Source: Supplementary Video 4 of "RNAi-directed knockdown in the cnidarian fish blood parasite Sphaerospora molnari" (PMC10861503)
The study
The authors isolate blood stages of the myxozoan Sphaerospora molnari from infected carp, keep them in short-term culture, soak them in double-stranded RNA (dsRNA) against one of two unusual actin genes, ACT1 or ACT2, and test what this does to the cells. These stages have a cell-in-cell structure: a primary cell contains secondary cells.

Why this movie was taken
It is one of a set comparing live cells given ACT1 dsRNA, ACT2 dsRNA, non-target GFP dsRNA or no treatment, at 24 h or 48 h. This one shows ACT1 dsRNA-treated cells at 24 h. ACT1 was chosen because earlier work linked it to motility in this parasite. Single panel, transmitted light in greyscale, no fluorescent marker; inverted microscope, 40× objective, cells in a 96-well plate. Recorded at 29.97 frames per second for 60 s according to the methods, then edited; no clock is printed, so the real time per frame in this file is uncertain. Scale bar 5 µm. The VEED.IO mark is a software watermark.

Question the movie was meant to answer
How do the surface and the movement of the cells look 24 h after the start of ACT1 dsRNA treatment?

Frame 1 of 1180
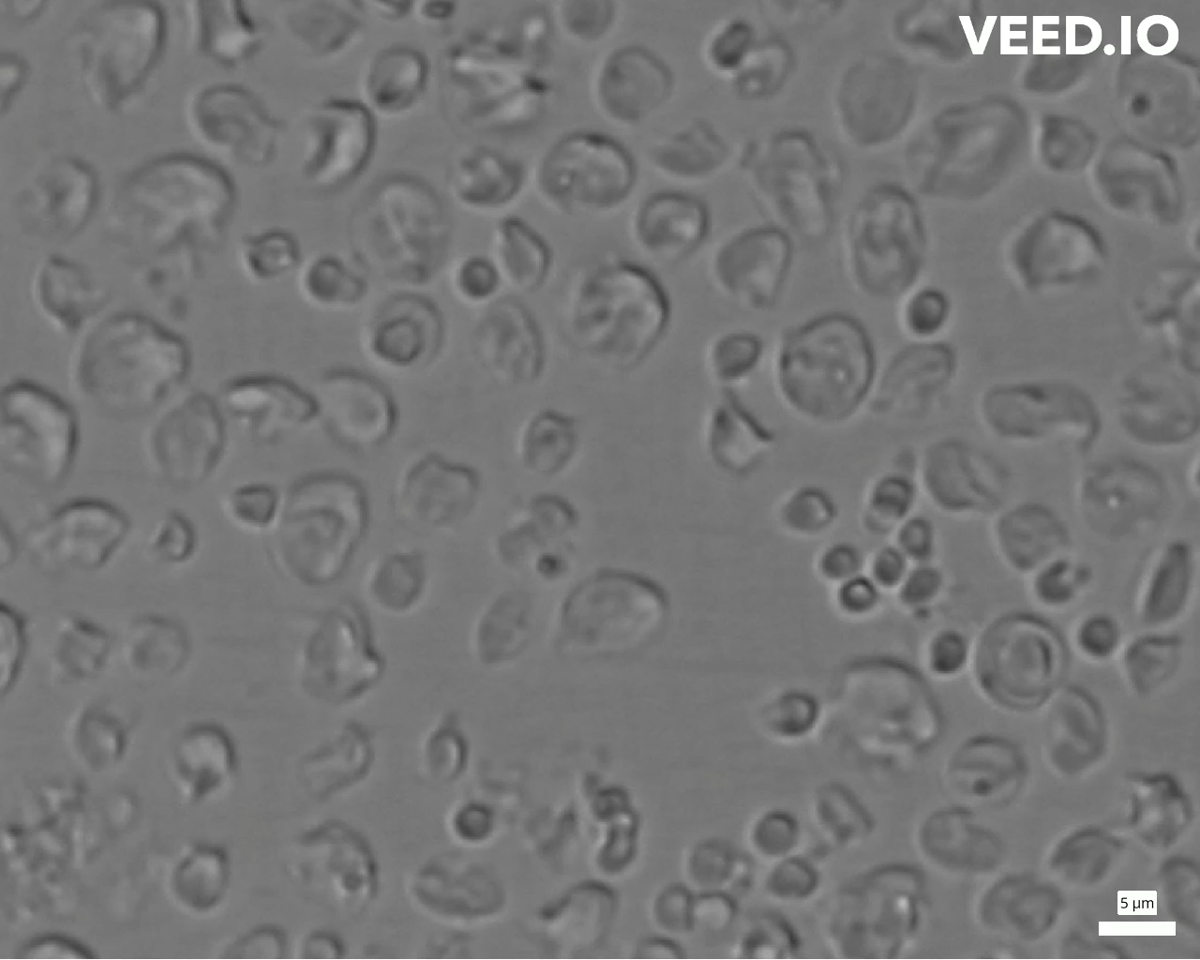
These are blood stages of *Sphaerospora molnari*, a myxozoan: a cnidarian reduced to a few cells, here a primary cell carrying secondary cells inside it. In earlier work, living blood stages moved constantly by throwing out membrane folds that turn the cell on the spot, and antibody against ACT1 labelled the primary cell's edge and its folds (PMC5159882). Soaking in ACT1 dsRNA should let the parasite's RNAi machinery destroy ACT1 transcripts. Protein already made must still turn over, so 24 h tests whether enough has been lost to alter the surface and its movement.

At this moment the population is mixed. The larger cells are about 6–8 µm across, and several enclose a distinct rounded body, consistent with the cell-in-cell plan. Many outlines are smooth and oval, but others are angular, crescent-shaped or drawn to a point, so part of the population still has, or has been fixed in, a deformed surface. Compact bodies of about 3 µm, some clustered, could be small two-celled stages, which are common in carp blood at 2.4–4 µm (PMC8833907), or released secondary cells or shrunken dying cells; residual host cells cannot be excluded. Granular clumps are probably remains of lysed cells. One still cannot show whether the folds are moving, and any knockdown effect needs the GFP-dsRNA and untreated controls.

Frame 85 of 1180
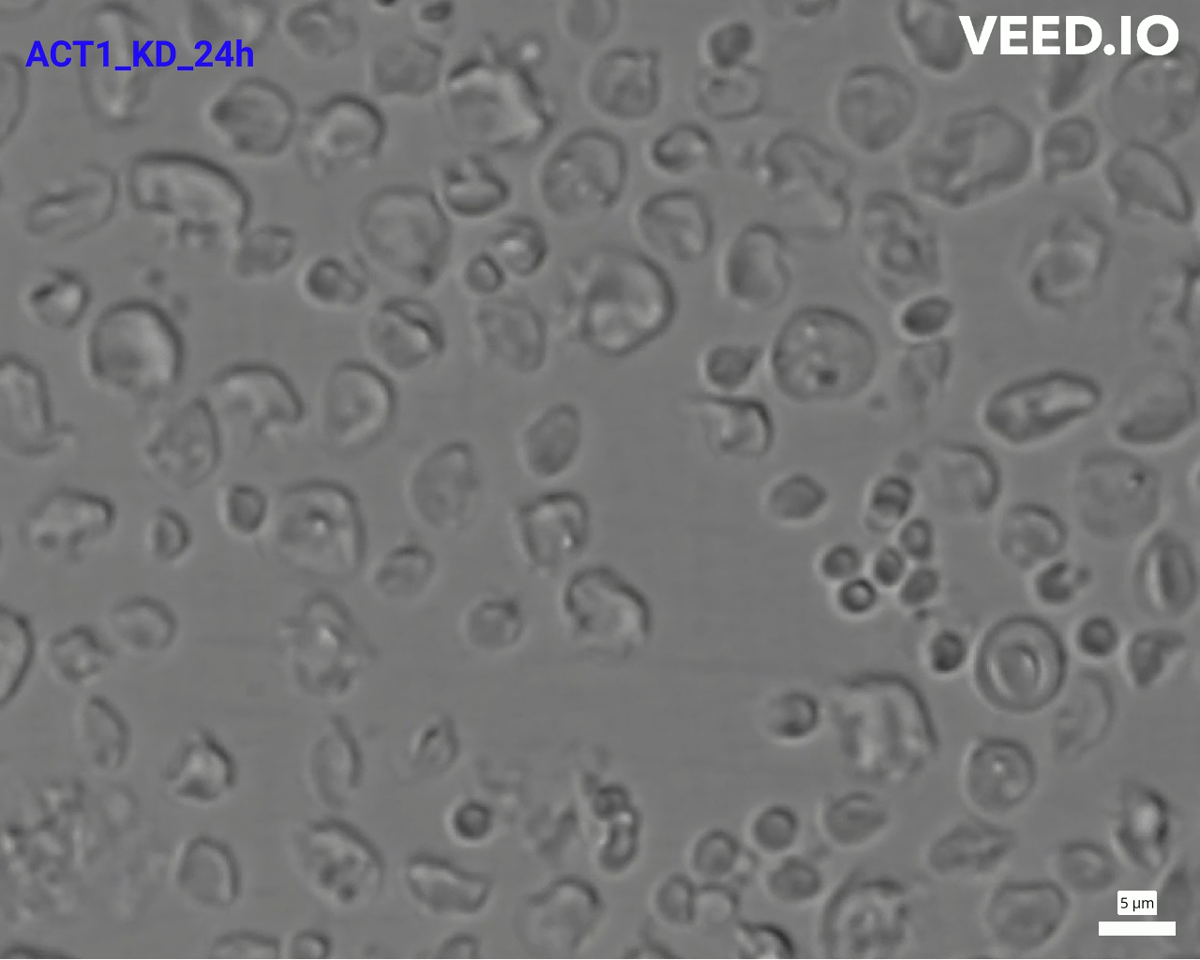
Many of the blood stages are actively reshaping their surface 24 h into ACT1 dsRNA treatment, so their deformed outlines are not fixed. One large cell goes from rounded to ragged and lobed along one edge, then back to a smooth, rounded outline. Its neighbour stretches from a broad dome into a curved, elongated form, and other cells gain or lose corners and notches. Most stay near their starting places, so the motion produces turning and folding rather than net travel.

The tight cluster of compact bodies and the lysed clump barely change, which argues against flow or drift as the cause. The pattern fits the membrane-fold-induced tumbling known for this parasite: folds of the primary cell rise and retract, driven by actin and myosin, and each gives an impulse that rotates the cell on the spot (PMC5159882). Some apparent shape change is therefore turning. Remaining ACT1 protein or other actins could sustain it. Motility is not abolished at this point, but a reduction or altered style cannot be judged without the controls, and the uncertain playback speed prevents a firm rate.

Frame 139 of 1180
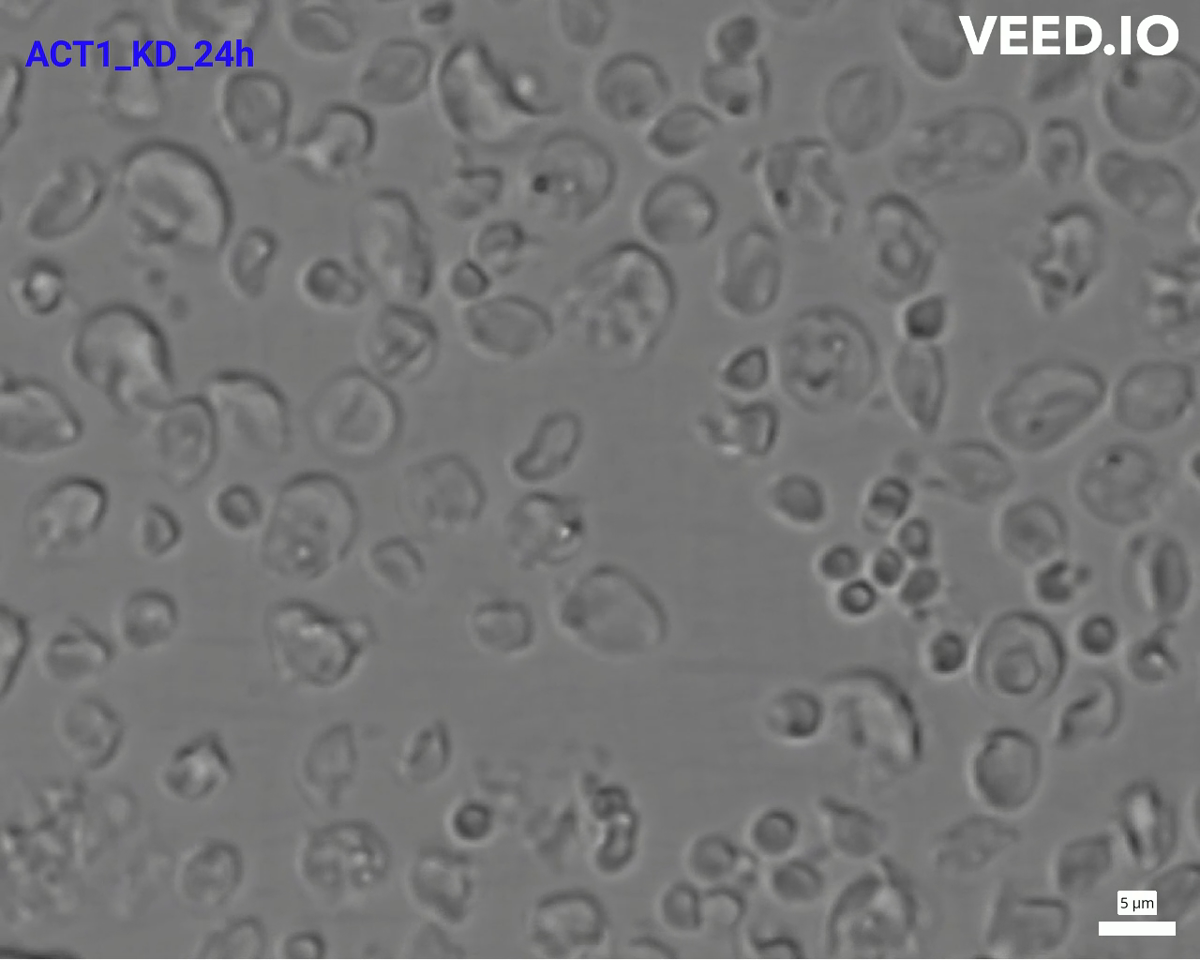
The blood stages keep folding and unfolding, and the remodelling is often concentrated on one side of the cell. A large dome-shaped cell keeps its smooth convex edge while its ragged opposite margin changes and the whole cell gradually becomes a more compact oval. Just below it, a rounded cell draws out a point that becomes a curved lobe, while a notched neighbour fills in and lengthens. Elsewhere a ragged cell smooths into an oval and a D-shaped cell rounds up.

This pattern probably reflects locally regulated cortical actin, with one region protruding or contracting as another relaxes, although tilting could mimic some of it. The cells still hardly travel. In earlier work these stages neither attached to the well floor nor used it for traction, and tumbled equally in suspension (PMC5159882), so folds that turn a free cell without pushing against anything would explain the lack of travel.

Some smaller cells also bend or become angular, including bodies of about 3–4 µm, so not all compact bodies are inert or dying; the tight cluster, however, remains unchanged. ACT1 dsRNA has not stopped surface activity here, but how much ACT1 protein remains is unknown.

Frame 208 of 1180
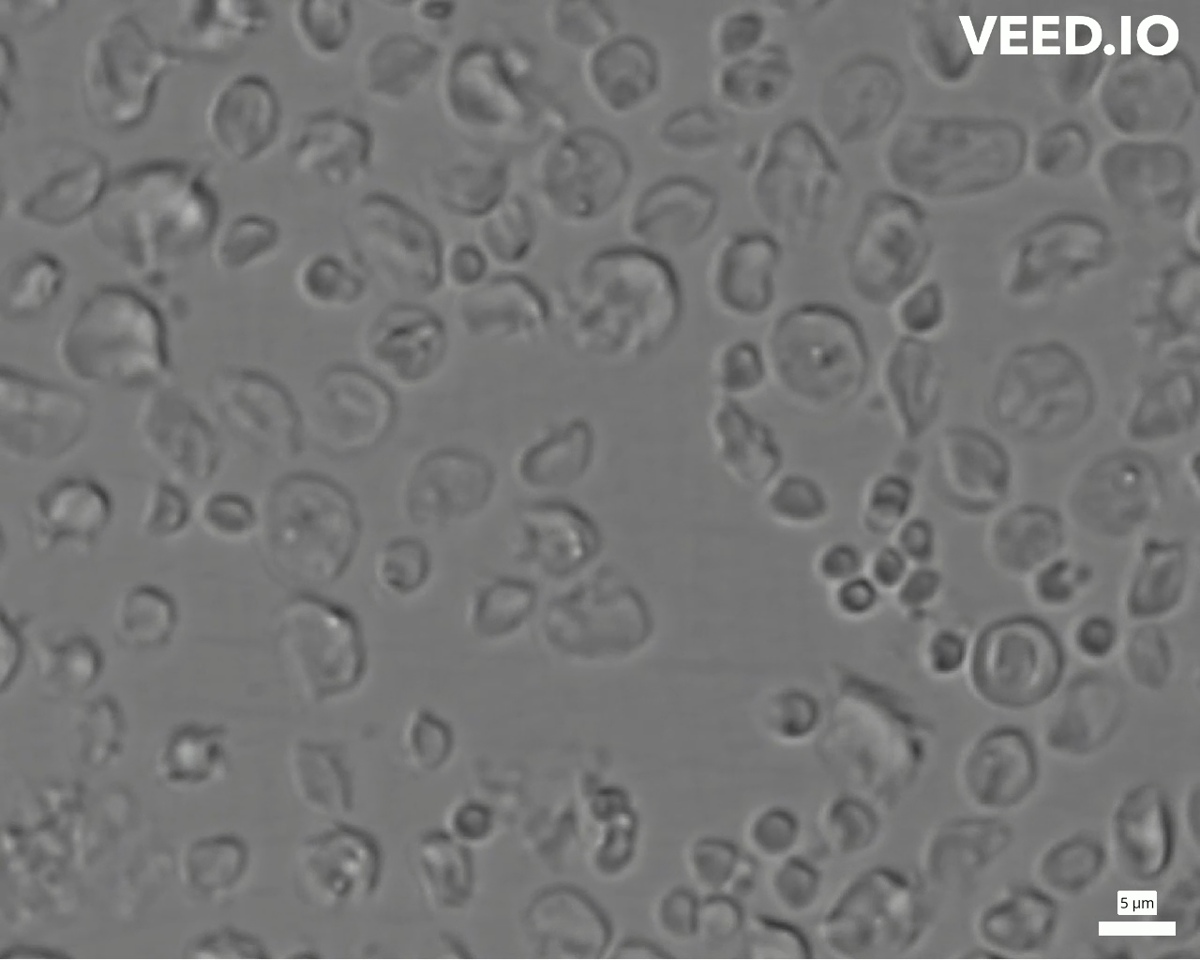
The blood stages can move their active surface to a new part of the cell, so the one-sided folding is not a fixed polarity. A large dome-shaped cell near the small-cell cluster began with a smooth convex edge; it lengthens, and that same side ends up ragged and fringed. Conversely, a large cell with a tapering, then toothed margin pulls it into a nearly straight edge, while its neighbour stays fringed throughout. Cortical actin is probably being assembled and contracted at shifting sites, although rolling could bring a different face into view.

Other cells change as a whole: an elongated one becomes angular and then a round disc, and a smooth oval becomes blocky and then notched. One cell-in-cell stage keeps its round outline while the body inside changes shape or orientation, so the secondary cell may move within a quiet primary cell, or simply turn.

The cluster remains static and net travel is still slight. Folding clearly persists under ACT1 dsRNA. Fringed and spiked cells are also common among the study's untreated cells at 24 h, so the fringes by themselves are not a knockdown effect.

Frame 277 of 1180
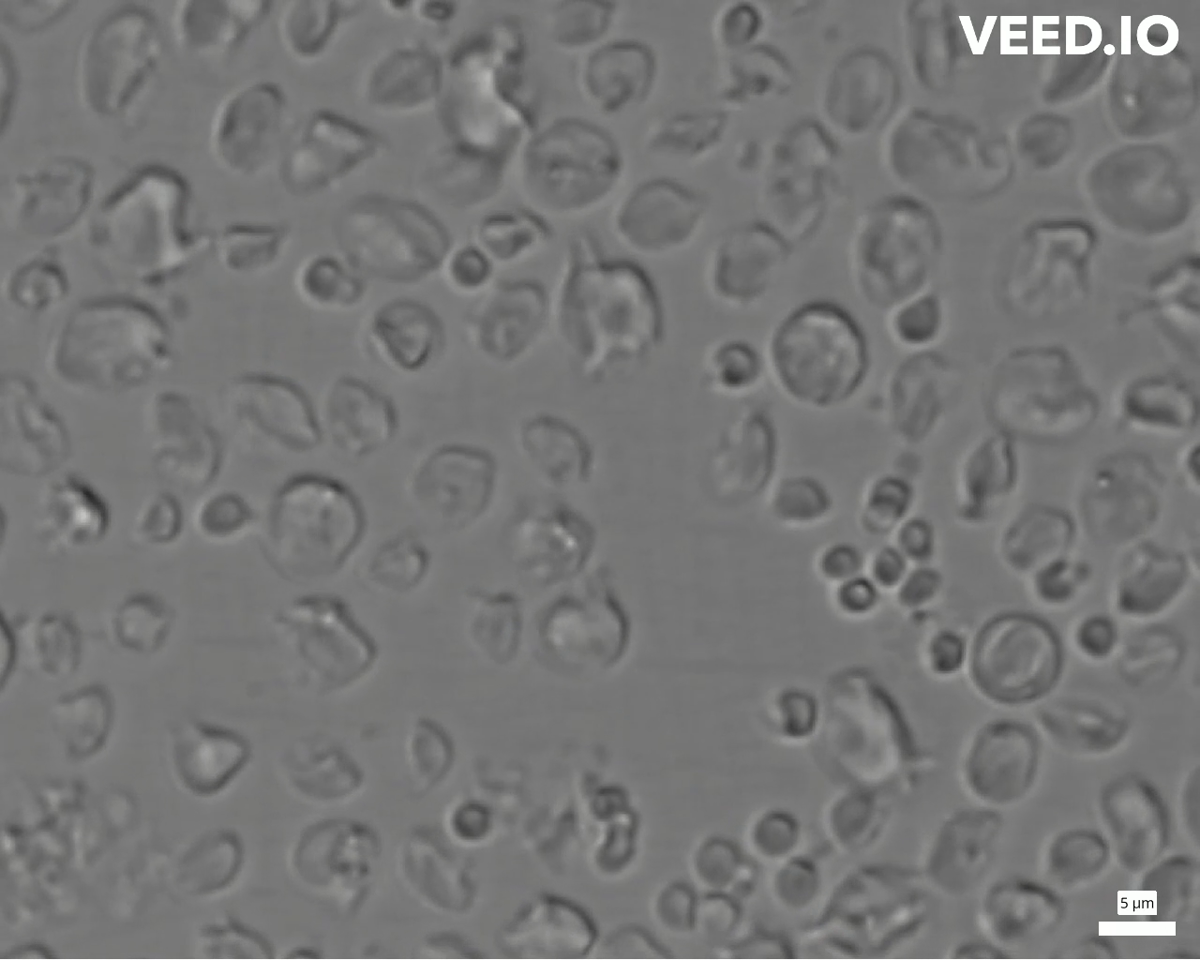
The blood stages can now be seen assembling and dismantling fine surface projections, which suggests that the fringes are transient structures rather than lasting damage. The large fringed cell below the cell-in-cell stage stays ragged for most of the interval, then ends as a smoother oval with only a small tuft left. Meanwhile a large domed cell squares off and puts out several short spikes at opposite ends. Local actin assembly probably pushes these out, with cortical contraction sharpening corners elsewhere: two irregular cells become triangular, and two neighbouring ovals narrow into angular forms and broaden again, though tilting may contribute.

In one smaller cell-in-cell stage, the inner body changes from bar-like to ring-like before the outer outline itself becomes angular. The secondary cell may therefore turn or deform inside, and the primary cell can still change shape around it.

The small-cell cluster stays inert and net travel remains slight. ACT1 dsRNA has not removed reversible protrusion at 24 h; its frequency still needs comparison with controls.

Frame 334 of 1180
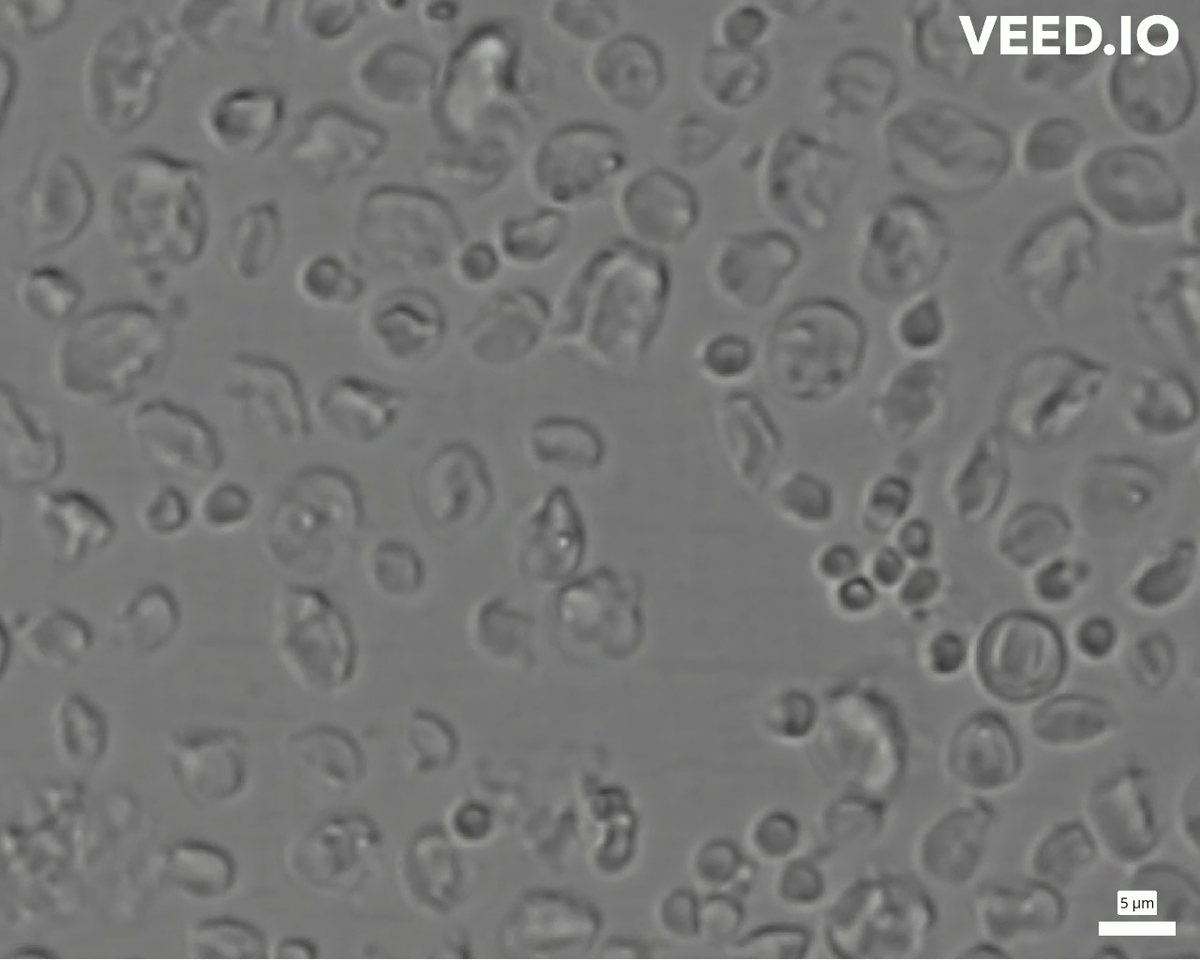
The blood stages reshape independently of one another, which points to control within each cell rather than a shared disturbance of the medium. Of two adjacent cells, one narrows from a dome to a spindle and then opens into an arch, while its neighbour first rounds up, stays round during the narrowing, and only later creases into an angular form. The large spiked cell loses its spikes and becomes a smooth arch with a flared base, so those projections were also transient. The pointed cell toward the edge rounds, draws out a tip again, then blunts. Repeated actin assembly and cortical contraction probably drive these cycles, though tilting may add to them.

In two cell-in-cell stages the inner body changes, to a crescent in one and a narrow block in the other, beneath a nearly constant round outline. The secondary cell may turn or deform inside, but tumbling of the whole cell would look similar, because a round primary cell keeps its outline as it rotates. The compact cluster remains still, and the cells still travel little.

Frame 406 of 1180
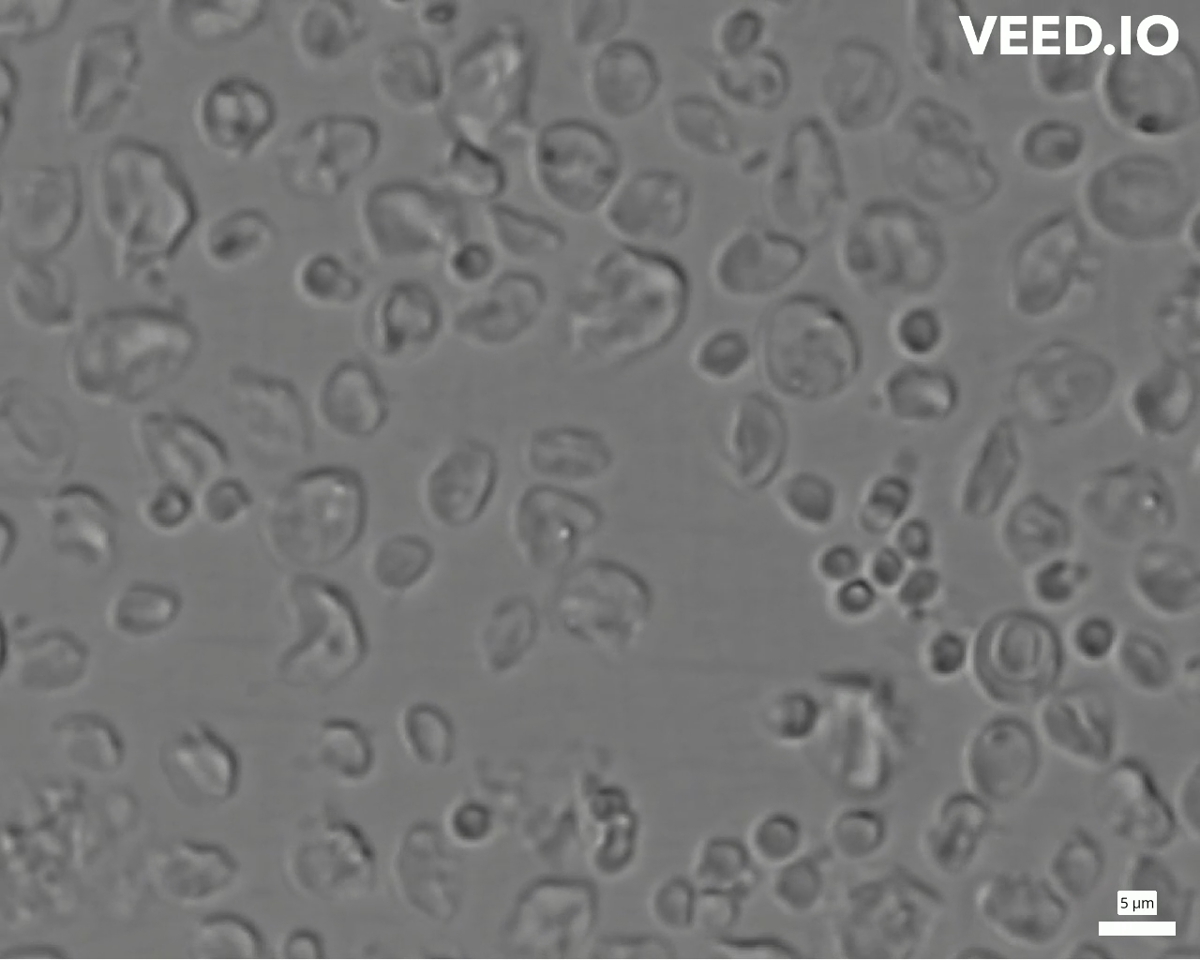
The blood stages run through whole cycles of protrusion and retraction, so the cortex is being rebuilt rather than settling into one shape. A large cell in the upper group goes from lobed to sharply cornered, narrows to a stalk-like base, rounds into a smooth oval, then turns angular with a short tail. The large arched cell that had lost its spikes grows side projections again and ends ragged. A blocky oval caves in along one side to become a deep crescent, probably through local cortical contraction or folding. One compact cell of about 3 µm withdraws a pointed tip and becomes round, adding to the evidence that some small cells are active.

In the smaller cell-in-cell stage, the inner feature shifts from bar to bright spot to crescent before the outline turns irregular. I was too confident in assigning such changes to the secondary cell: a surface fold seen face-on could look similar. The compact cluster remains static, and activity shows no obvious decline under ACT1 dsRNA here.

